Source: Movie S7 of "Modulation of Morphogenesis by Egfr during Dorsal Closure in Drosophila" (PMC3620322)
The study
The authors alter Egfr signalling in Drosophila embryos, in the whole embryo or in chosen tissues, and examine dorsal closure, when the two sides of the epidermis meet over a dorsal opening. The opening is spanned by the amnioserosa, an extra-embryonic single layer of large flat epithelial cells.

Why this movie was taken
It is the wild-type reference for two movies of embryos with raised Egfr levels in the amnioserosa. A living embryo, called stage 15 in the caption, expresses GFP under the amnioserosa driver Gal4-NP3312. The single greyscale panel shows GFP; brightness reports where the driver is active. The caption says only "GFP"; signal in the frames looks largely nuclear, but a nuclear tag is not stated for this movie. The paper does not identify labelled cells outside the amnioserosa. Time-lapse confocal, 20X objective, hanging-drop mount to avoid compression. 60 frames; frame interval, scale and embryo orientation are not given.

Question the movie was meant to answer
How do the shape and extent of the amnioserosa change over time, if at all, in a wild-type embryo?

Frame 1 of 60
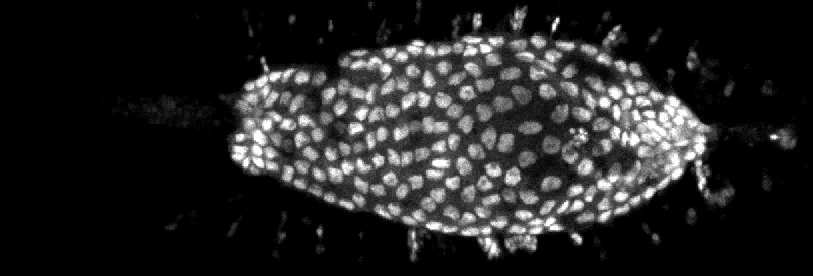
The amnioserosa still spans a wide dorsal opening, so closure has far to go. Its nuclei fill a lens-shaped territory, tapered at one canthus and blunter at the other. NP3312-driven GFP marks this single squamous sheet, while the surrounding epidermis is mostly unlabelled and shows up only as the dark border.

From other work, closure combines several forces: amnioserosa cells pulse and constrict their apices, some delaminate, an actomyosin cable tightens along the epidermal leading edge, and filopodia zip the two flanks together at the canthi. The sheet is finally internalised and dies. Egfr signalling is thought to restrain amnioserosa death, and this wild-type embryo sets the normal pace and geometry against which raised Egfr will be judged.

Nuclei are large, rounded and well spaced in the broad middle, consistent with flat, spread cells, but small, bright and crowded at the tapered canthus, where cells are probably contracting or folding under the converging flanks. Near that end, a cluster of bright granules may be a fragmenting, dying cell, or debris inside a hemocyte; one frame cannot decide. Labelled cells outside the sheet, some at fairly regular intervals along the flanks, are unidentified, so they should not be counted as amnioserosa.

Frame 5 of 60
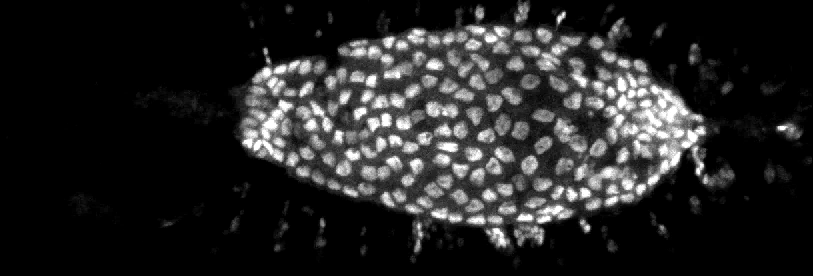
The amnioserosa is beginning to shorten, by about three percent, while the opening stays as wide as before. The blunt canthus draws in toward the middle of the sheet. The tapered tip looks almost still, but labelled cells of the neighbouring flanks drift along the embryo toward it, so relative to them it draws in too, and both canthi are probably gathering. The flanks shift sideways together in the same direction, which is mostly drift of the embryo rather than closure.

At the blunt canthus, nuclei pack into a tighter, brighter band and several become narrower, so cells there are probably contracting or folding beneath the advancing epidermis. Crowding can itself raise nuclear brightness, so this need not mean stronger NP3312 activity. In the broad middle, nuclei stay large and spaced while jostling relative to one another, as expected if neighbouring cells pulse out of step; apices are unlabelled, so that is inference.

The granular cluster near the tapered canthus loosens into separate, fainter specks over the next three frames and is gone by frame 5. It could have dispersed, been carried off by a hemocyte, or left the focal plane, so cell death remains unproven.

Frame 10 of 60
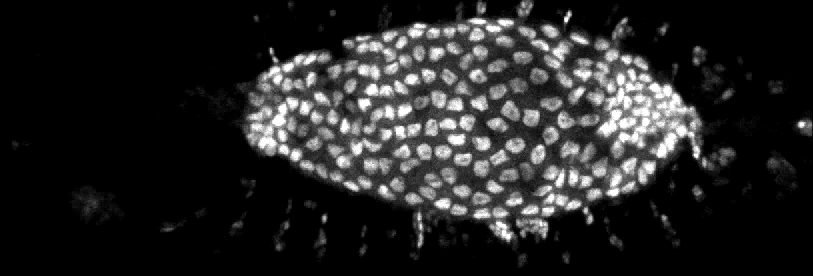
The amnioserosa continues to shorten slowly, now mainly from its tapered canthus: once drift along the embryo is allowed for, the blunt canthus hardly advances. Its width barely changes. The two flanks are not yet clearly converging, as both margins shift the same way by similar small amounts. So the opening's area changes little, and shortening fits early gathering at a canthus better than general contraction of the sheet.

The clearest change is at the tapered canthus, where small, bright nuclei gather into a denser group with a sharper inner border. Just inside it lie large, dimmer, sparse nuclei. Cells there are probably contracting or being tucked under the epidermis, with the sheet dipping locally; dimness could therefore reflect depth. Irregular pairs beside this border resolve into separate nuclei, so they were overlapping, not fragmenting.

Crowding at the blunt canthus persists but does not clearly increase, and the middle nuclei still change spacing. A bright labelled body beyond the tapered canthus moves steadily away from the sheet; its identity is unknown, though a migrating hemocyte is possible.

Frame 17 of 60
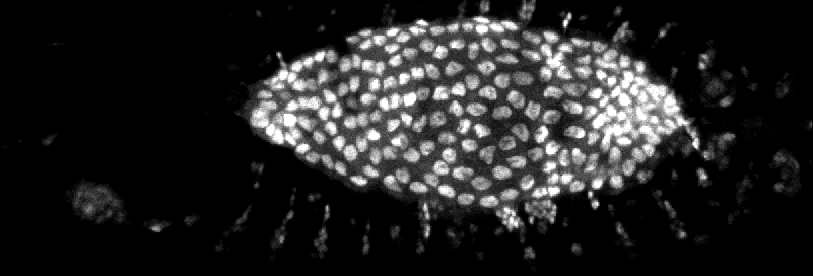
The two epidermal flanks are now converging, so the amnioserosa narrows by about five percent as well as shortening. One flank seems to do all the moving, but both canthi shift the same way, so the whole embryo is drifting or rolling. Measured against the canthi, the apparently still flank approaches by a similar small amount. Labelled cells beside the moving flank travel with the margin, as expected if epidermis and sheet move together.

The formerly blunt canthus sharpens into a point as its margins draw together, which fits the start of zippering there, although the epidermal edge and its filopodia are unlabelled. Shortening comes from the opposite canthus, whose tip retracts. Between its dense nuclear group and the broad middle, smaller overlapping nuclei line up in a narrow bright crease that runs in from both flanks; the sheet is probably starting to fold across its width. The gap between the dense group and the adjoining flank also fills with overlapping nuclei.

Nuclei in the middle remain comparatively large and rounded, and no clear wave of fragmentation appears, so widespread cell death is not evident at this stage.

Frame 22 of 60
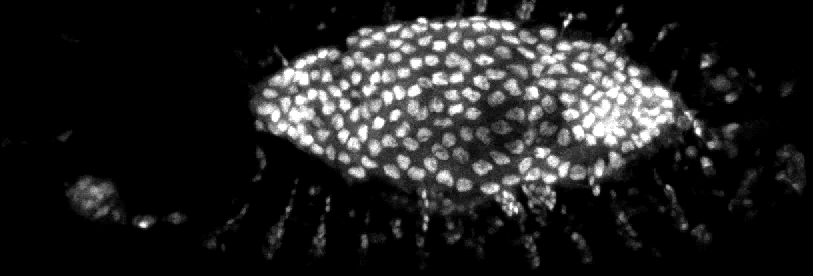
The amnioserosa keeps narrowing, by roughly another twentieth, mostly through the advancing flank; the opposite margin stays nearly still, although the canthi drift with the advancing side. The two granular labelled clusters beside the moving margin are carried with it, so epidermis and sheet are probably moving together. Length hardly changes, so convergence of the flanks now contributes more than shortening.

Just outside the advancing margin at mid-sheet, a blurred labelled band brightens steadily. It is probably a rim of amnioserosa already tucked beneath the epidermis, though deeper labelled tissue turning into view is possible.

Between the broad middle and the dense group at the originally tapered canthus, a patch of nuclei dims gradually while most stay intact and keep their neighbours. The sheet is probably dipping there; lower focus explains this better than loss of NP3312 activity or death. One nucleus near the crease shrinks, becomes irregular and fades between its neighbours. Its cell may be delaminating, as about a tenth of amnioserosa cells do before closure ends (PMC12402285), though it could simply be sinking with the fold. Nuclei near the advancing flank crowd together, consistent with local apical contraction, but apices are unlabelled.

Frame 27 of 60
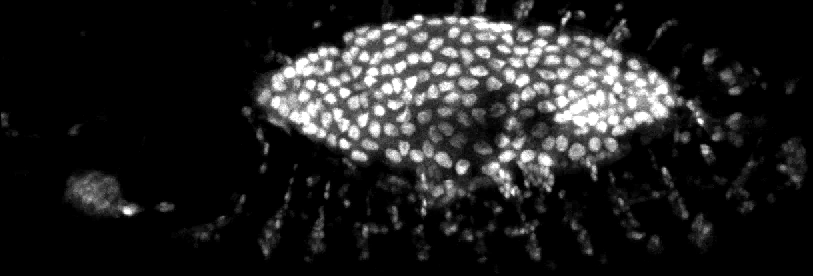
The amnioserosa narrows faster than it shortens, losing nearly another tenth of its mid-sheet width. The same flank seems to advance alone, but both canthi move sideways with it. Relative to the canthi, the apparently still flank therefore closes in at least as much, so the one-sided look comes largely from the embryo rolling or drifting. The granular clusters beside the advancing margin still travel with it, so epidermis and sheet probably remain coupled. The blurred band outside that margin brightens further and shows rounded nuclei, as expected of amnioserosa tucked beneath the epidermis.

The narrowing probably buckles the sheet inward. Nuclei beside the dense group and toward the advancing flank fade progressively, and the dim patch spreads into a trough, yet most keep their rounded outlines. The single nucleus that had faded near the crease can still be followed as a dim, whole nucleus, so sinking with the fold is likelier than delamination.

Across the trough, the dense group packs tighter and the sparse gap between it and the row of rounded nuclei along the advancing flank narrows. Those marginal nuclei remain intact, so cells are probably contracting or folding together without widespread death.

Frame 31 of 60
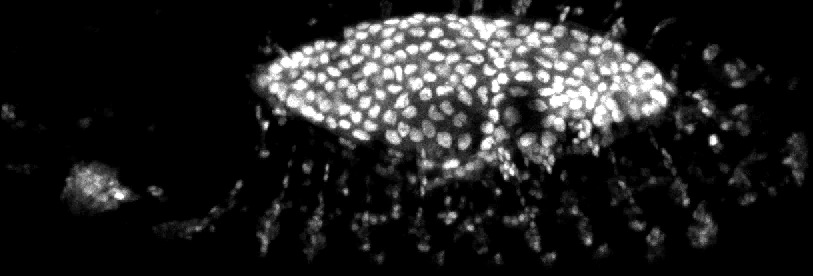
The amnioserosa loses about another tenth of its width. Both canthi again shift sideways with the advancing flank, so the opposite margin, which looks fixed, is also converging relative to them. The crease across the sheet tightens: nuclei squeeze into a narrow bright band running from flank to flank, consistent with cells compressed on a ridge. The band of probably tucked tissue outside the advancing margin sharpens into a bright strip.

On one side of the ridge, toward the advancing flank, some of the dim nuclei begin to brighten again with their outlines intact. This supports the view that they had sunk out of focus, rather than lost NP3312 activity or died. On the other side, the hollow next to the dense group stays dark.

The intact row along the advancing flank is disturbed. Small bright pieces appear beside it, then one rounded nucleus gives way to a compact, bright, curved body with granules. That cell may have died and fragmented, perhaps while being extruded; a hemocyte carrying labelled debris across an intact nucleus would look similar. Its neighbours crowd or dim, probably being tucked under the epidermis, so any death looks local.

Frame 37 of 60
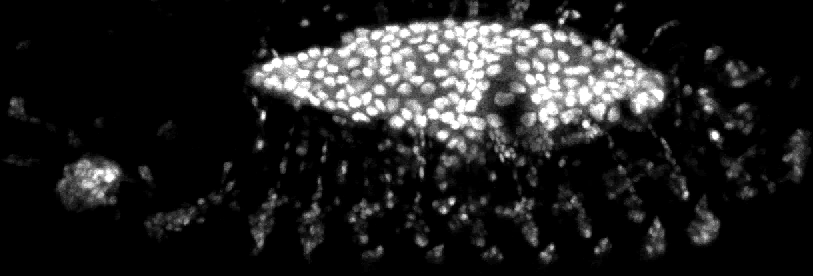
Both epidermal flanks now visibly advance in opposite directions, because the embryo's sideways shift has slowed: the canthi move little and the formerly still margin starts inward. The amnioserosa narrows by about a sixth. Its length barely changes, and the originally blunt canthus tapers further, consistent with continued zippering.

The trough toward the advancing flank closes. Its dim nuclei brighten first, still intact, then crowd against the ridge and the labelled strip along that flank, until ridge and trough merge into one dense patch. These cells have probably risen back toward the focal plane and been compressed or contracted together, so the sinking was reversible and was not a step in their loss.

The hollow beyond the ridge persists, still holding a few large, dim but whole nuclei. The dense group beyond it loosens into more separate nuclei, so its packing was partly reversible folding. A small new hollow opens near that canthus. The curved body breaks into granules beneath the margin, and by frame 33 a whole nucleus occupies its site, either a neighbour or the same nucleus after debris passed over it; only specks remain by 37. No wave of fragmentation follows.

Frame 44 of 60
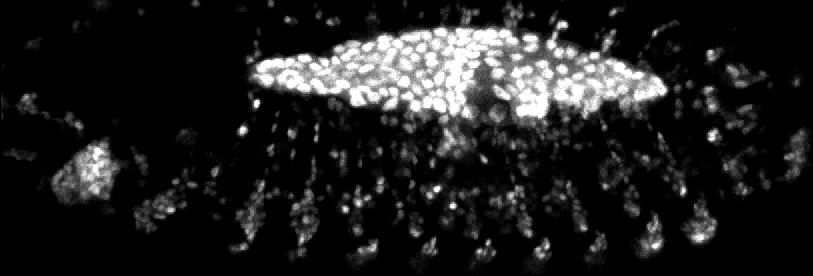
The amnioserosa now narrows sharply, losing about a fifth of its mid-sheet width while its length barely changes. The same flank does most of the advancing, and the opposite one keeps moving in slowly. Both canthi become slimmer and more pointed, which fits zippering at each end; the small hollow near the originally tapered canthus disappears.

Part of the narrowing is probably tucking. A bulge of sharp nuclei on the advancing side of mid-sheet blurs and dims into a fuzzy patch outside the new sheet edge, where the labelled strip lay before, as expected if those cells slid beneath the advancing epidermis. Labelled cells close to that margin now move about three quarters as far as it does, and those farther out about half as far; epidermal stretching could produce this gradient, and so could rolling of the embryo.

The remaining hollow narrows, its few large nuclei still whole, while nuclei beside it pack into a compact, very bright block at the margin. Haze between nuclei also increases, consistent with cells contracting, thickening or overlapping. No wave of fragmentation accompanies this faster narrowing.

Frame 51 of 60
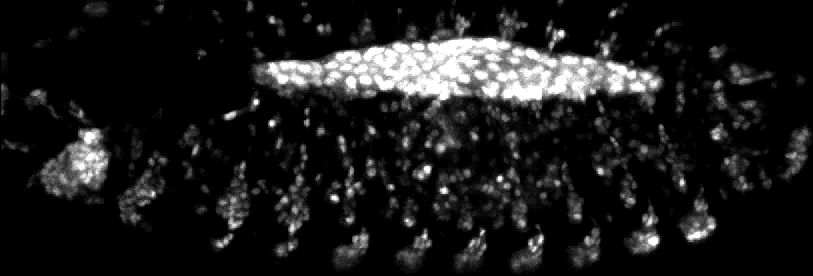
The amnioserosa keeps closing at about the absolute pace of the last interval, but because the opening is smaller this takes about a third of its mid-sheet width, while its length falls only slightly. Both flanks clearly advance in opposite directions while the canthi hardly shift sideways, so this is true convergence. The faster flank covers nearly twice the distance, and its margin straightens. Labelled cells farther out on that side follow about two thirds as far as the margin, so the intervening epidermis may be stretching, unless those cells lie deeper or the embryo is still rolling.

The hollow closes to a small dim remnant as the surrounding nuclei converge. The bright marginal block becomes part of a continuous crowded band, with haze filling the gaps. Cells are probably contracting, thickening and overlapping; neither the sheet's narrowing nor the hollow's closure needs mass cell loss.

The fuzzy patch outside the margin lags behind and thins into a faint streak, which fits tucked tissue being overrun by epidermis, though a deeper structure is possible. At the originally blunt canthus, nuclei dim and blur, probably sinking beneath the zippering flanks. No wave of fragmentation appears.

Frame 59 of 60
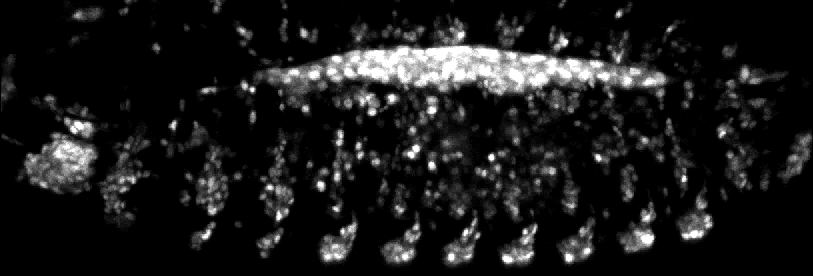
The amnioserosa keeps converging to a slit, losing a little over a quarter of its mid-sheet width, spread fairly evenly over the interval and slower than before. The same flank still covers about twice the distance of the other, and labelled clusters beside the slower flank travel inward with its margin. Length hardly changes apart from a dimming tip, so zippering produces little visible shortening. GFP-positive tissue already tucked under unlabelled epidermis could still be visible, making the sheet longer than the true opening.

The last gaps between nuclei fill with haze and nuclear outlines merge, as expected if cells are contracting, thickening and piling up. At the canthus already dimming, nuclei sink further into a thin, faint tail, and dim, blurred patches of labelled tissue emerge just outside the margin beside it; these cells are probably being internalised beneath the flanks.

The faint streak at mid-sheet disperses, while small labelled nuclei come to lie against that margin. They may be epidermal cells, hemocytes or tucked amnioserosa.

Closure remains visibly incomplete, and the sheet has become compact without any clear wave of fragmentation; nuclear overlap could hide isolated deaths.

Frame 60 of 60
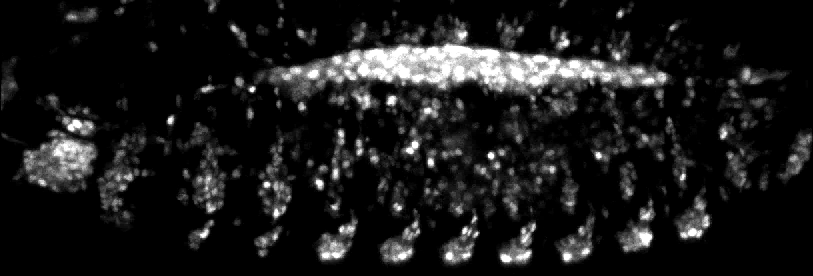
The amnioserosa barely changes over this single interval: its mid-sheet width and length stay the same within frame-to-frame variation, and both canthi hold their positions. Within the sheet, bright nuclei shift slightly against one another, so the crowded cells are probably still jostling or overlapping. One interval is too short to tell whether convergence has stalled or is only slow, and closure is still incomplete when the movie ends.

Small labelled nuclei in the flank move a little in different directions, so they do not behave as one rigid sheet. Some may be migrating hemocytes or lie at other depths; their identity remains open.

Over the whole movie, this wild-type amnioserosa goes from a broad lens to a compact slit, losing far more width than length. Contraction, folding and tucking under the epidermis could account for most of this. Granular bodies suggested at most two local deaths, both unproven, and overlap now hides individual cells.

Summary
Dorsal closure draws two epidermal flanks over the amnioserosa; from other work, amnioserosa contraction, an epidermal actomyosin cable and zippering at the canthi drive it. NP3312-driven GFP marks the amnioserosa nuclei here, so forces and the epidermal edge are inferred. No frame interval is given, so times are frame numbers.

From frames 1 to 17 the sheet mainly shortens as nuclei crowd at the canthi, increasingly from the tapered one, and the blunt one sharpens. A crease forms across it from about 12–17. From 17 it mostly narrows, with a trough beside the crease at 22–31 that recovers by 37, its nuclei intact. A labelled band, probably tucked amnioserosa, appears outside one margin from about 17–20. The absolute pace is greatest and fairly steady at 27–51, nearly 2% of the starting width per frame, then eases. The sheet ends as a compact slit, still unclosed. Until about 31 the canthi shift sideways with one flank, and much of that flank comes into view, so the embryo probably rolled. Measured against the canthi, both flanks converge; the early one-sided advance is largely apparent.

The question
The wild-type amnioserosa changes greatly, from a broad lens to a thin slit. Its mid-sheet width falls to roughly a quarter, while its labelled length falls by only about a sixth, mostly before frame 31. Frames 1, 17, 31, 44 and 60 show this clearly. The movie answers the question clearly for overall shape and direction of change, but partly for extent. Rolling would foreshorten the width, and tucked cells are probably still counted: in the paper's E-cadherin wild-type movie (S6), a bright labelled seam persists beyond each canthus while the open sheet between them shortens strongly. Without scale or frame interval no absolute rate can be given. The movie ends before closure, so final internalisation and death are not shown, and one embryo cannot define normal variation.

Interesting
First, a trough forms and one part recovers (frames 22–37): individual nuclei can be followed as they dim to about a third of their brightness and return. The sheet may buckle reversibly when narrowing outpaces contraction. I am fairly sure of the recovery, moderately of buckling; z-stacks with a membrane marker would separate bending from focus changes.

Second, regularly spaced labelled clusters grow conspicuous along one flank, clearest at 44–60. NP3312 may be active in segmentally repeated cells, perhaps sensory organs or oenocytes. The repetition is clear, the identity a guess, and rolling may explain their appearance. Similar clusters lie beside the sheet from the start of one raised-Egfr movie (S8, which adds a second driver). Co-staining with neuronal and oenocyte markers, and imaging from the side, would test this. Smaller scattered cells might be hemocytes, testable with a hemocyte marker.

Third, the sheet narrows greatly with only one or two possible deaths (granular bodies at frames 1–4 and 28–37), although about a tenth of amnioserosa cells are reported to delaminate before closure ends (PMC12402285). Contraction and tucking may do most of the work, or overlap and a nuclear label may hide losses. Confidence is low. A live caspase reporter with membrane-based cell tracking would count deaths and delaminations.

